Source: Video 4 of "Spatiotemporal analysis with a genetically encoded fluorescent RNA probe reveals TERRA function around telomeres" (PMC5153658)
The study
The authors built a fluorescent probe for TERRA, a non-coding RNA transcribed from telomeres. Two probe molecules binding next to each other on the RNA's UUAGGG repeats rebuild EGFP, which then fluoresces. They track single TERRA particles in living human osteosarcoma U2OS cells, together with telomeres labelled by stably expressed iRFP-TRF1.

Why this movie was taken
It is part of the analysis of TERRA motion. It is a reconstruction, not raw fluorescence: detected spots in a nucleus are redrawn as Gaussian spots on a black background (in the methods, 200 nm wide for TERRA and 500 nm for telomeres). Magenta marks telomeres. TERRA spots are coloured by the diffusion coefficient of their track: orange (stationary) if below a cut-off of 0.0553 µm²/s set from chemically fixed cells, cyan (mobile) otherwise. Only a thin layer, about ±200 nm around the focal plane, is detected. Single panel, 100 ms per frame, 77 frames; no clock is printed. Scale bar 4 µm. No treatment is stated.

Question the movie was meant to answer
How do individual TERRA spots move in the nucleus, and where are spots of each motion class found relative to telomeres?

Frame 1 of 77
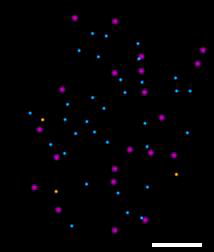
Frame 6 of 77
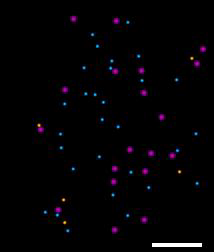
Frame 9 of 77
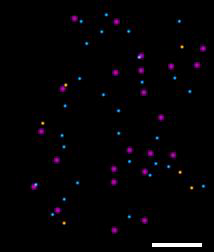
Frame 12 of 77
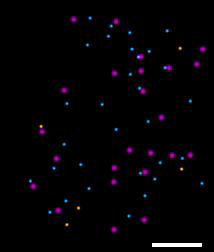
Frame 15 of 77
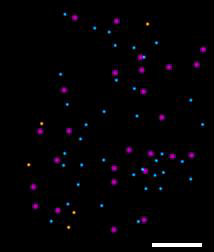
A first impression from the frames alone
Recurrent slow TERRA in a zone with no visible telomere. TERRA keeps occupying a patch roughly 1-1.5 µm across. A pair of mobile-class particles lies there in frames 1-5, and stationary ones in frames 16-18 and 24-27. From frame 29 to 42 two mobile-class particles repeatedly sit about 0.8-1 µm apart, with one of them missing in some frames, and one stays to frame 46. The patch is empty at frames 48-55. It is occupied again around frames 68-74, ending with a stationary-class particle. Repeated return to one place in both classes suggests a fixed affinity site. Possibilities include a nuclear body, interstitial telomeric repeats, another TERRA-binding locus or a telomere outside the slice. A crowded nucleus gives some chance recurrence.

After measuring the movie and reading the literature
Bright telomere-RNA probe patch with no visible telomere
In one living cancer-cell nucleus (1 of 1 examined), the signal of a probe for an RNA made by telomeres is concentrated in a small patch about 2.8 µm from any visible telomere, and the repeated departures and returns seen in the redrawn movie are largely gaps left by spot selection, while what holds the signal there is untested.

The tests that would decide cause could not be run: there is no z-stack, no RNA or DNA FISH in this cell, no nuclear-body marker and no second cell. Two spot-clustering tests came out against a strong claim. What follows is one patch in one cell.

The described sequence is in the pixels. Within 0.75 µm of the patch centre S4 has 76 detections in 55 of 77 frames, and no drawn telomere comes within 2.76 µm of the centre. But repositioning whole tracks at random gives an equally full patch somewhere in 62-69% of runs. Steps are shorter there than elsewhere, yet not exceptional among patches. S4 alone therefore does not show a special site.

S1, S2 and S3 show the same cell at the same time. In S3, which draws spots that S4 omits, the patch is the densest in the nucleus and occupied in 68 of 70 frames; even so, 14.5-25% of null runs reach that count somewhere. The strongest support is raw fluorescence: the patch is the brightest smoothed region, above 150 of 150 random discs, although another patch, beside a telomere, nearly equals it, and it is only third relative to local background.

The "empty" period is mainly selection. During S4 frames 47-57, S3 has 15 spots in the patch, reached by only 2% of discs. Raw signal has by then weakened. At S4 frame 20 the raw patch is near its brightest, yet neither reconstruction draws a spot. So departures and returns in S4 cannot be read as molecules leaving and rebinding. That S4 drops short tracks is my inference.

No TRF1 signal is seen in the patch, but simulated dim or strongly defocused telomeres would also be missed, so an off-plane telomere remains the main rival for cause. Spots here are wider than elsewhere and lie on a bright background, so crowding may corrupt both detection and motion class.

The authors plot this patch in Fig. 2b and in the mobile map of Fig. 3b, but discuss only foci on or 1-2 µm from telomeres, and Supp Fig 6c counts peaks only to 2 µm. Clusters of TERRA away from telomeres were later reported in living cells (PMC6152429; PMC8841788). What remains is a modest, unreplicated case of a known kind.

Deciding experiment: z-stacks with TRF1, nuclear-body markers and TERRA RNA FISH at such patches in many cells.

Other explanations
1. Chance overlap of diffusing tracks. For: 62-69% (S4) and 14.5-25% (S3) of null runs match it. Against: raw haze above all 150 random discs, though this place was chosen after seeing the data. About 12%.
2. Telomere above or below the slice. Cannot be run: no z-stack. For: a median-flux telomere blurred to sigma 0.72-0.96 µm would give only 2.1-1.6, near noise; dim ones vanish at 0.48 µm. Against: median flux at sigma 0.48 µm would give 4.6 and nothing is seen. About 25%; compatible with a real patch.
3. Probe aggregate, autofluorescence or defocused haze. For: broad halo; the supplement says S1 contains out-of-focus background; wider puncta. Against: frame-to-frame changes, resolved puncta. About 18%.
4. Nuclear body, interstitial repeats or other binding locus. No marker; not separable.
5. True emptying at S4 47-57. For: raw excess drops and passes the 95th percentile in only 40% of these frames. Against: 15 S3 spots, top 2% of discs. About 10%.

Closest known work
Nearest: PMC6152429 (opened, passages): single-telomere TERRA in living AGS cells forms clusters about 550 nm wide that meet telomeres only transiently. Same: TERRA clusters away from telomeres in living cells. Differs: tagged single-telomere TERRA, compact clusters, other cell line. 
PMC5153658 (source, opened): the same patch plotted in Figs 2b and 3b, unremarked.
PMC8841788 (opened, passages): non-telomeric TERRA foci in living U2OS with anomalous diffusion; foci tracked as single objects.
PMC11168465 (opened, passages): TERRA mostly nontelomeric.
PMC12720007 (opened, passages): bioinformatic non-telomeric TERRA binding in mouse ES cells.
PMC12019227, PMC10925046 (abstract openings only): TERRA phase separation.
Left as new: only that in this one cell a patch holds several mostly mobile-class probe spots at about 2.8 µm from visible telomeres.

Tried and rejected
- S4 recurrence as evidence of a special site: rejected, 62-69% of null runs match.
- S3 density as proof of a special site: not significant, 14.5-25% of null runs match.
- Emptying at 48-55: not supported, S3 has 11 spots there (95th percentile of discs 9).
- Exceptional slowness: not supported.
- Hidden faint TRF1: none above noise, but test blind to strong defocus.
- Raw flux predicting S4 count: r = 0.16.
- The overall S3-to-S4 match of 2051 of 5395 is understated, since it counted telomere peaks; the cleaned S3 total is 4149.
- Duplicate frames: none. Halo centroid drifts left by several px as signal fades, against a strictly fixed point.

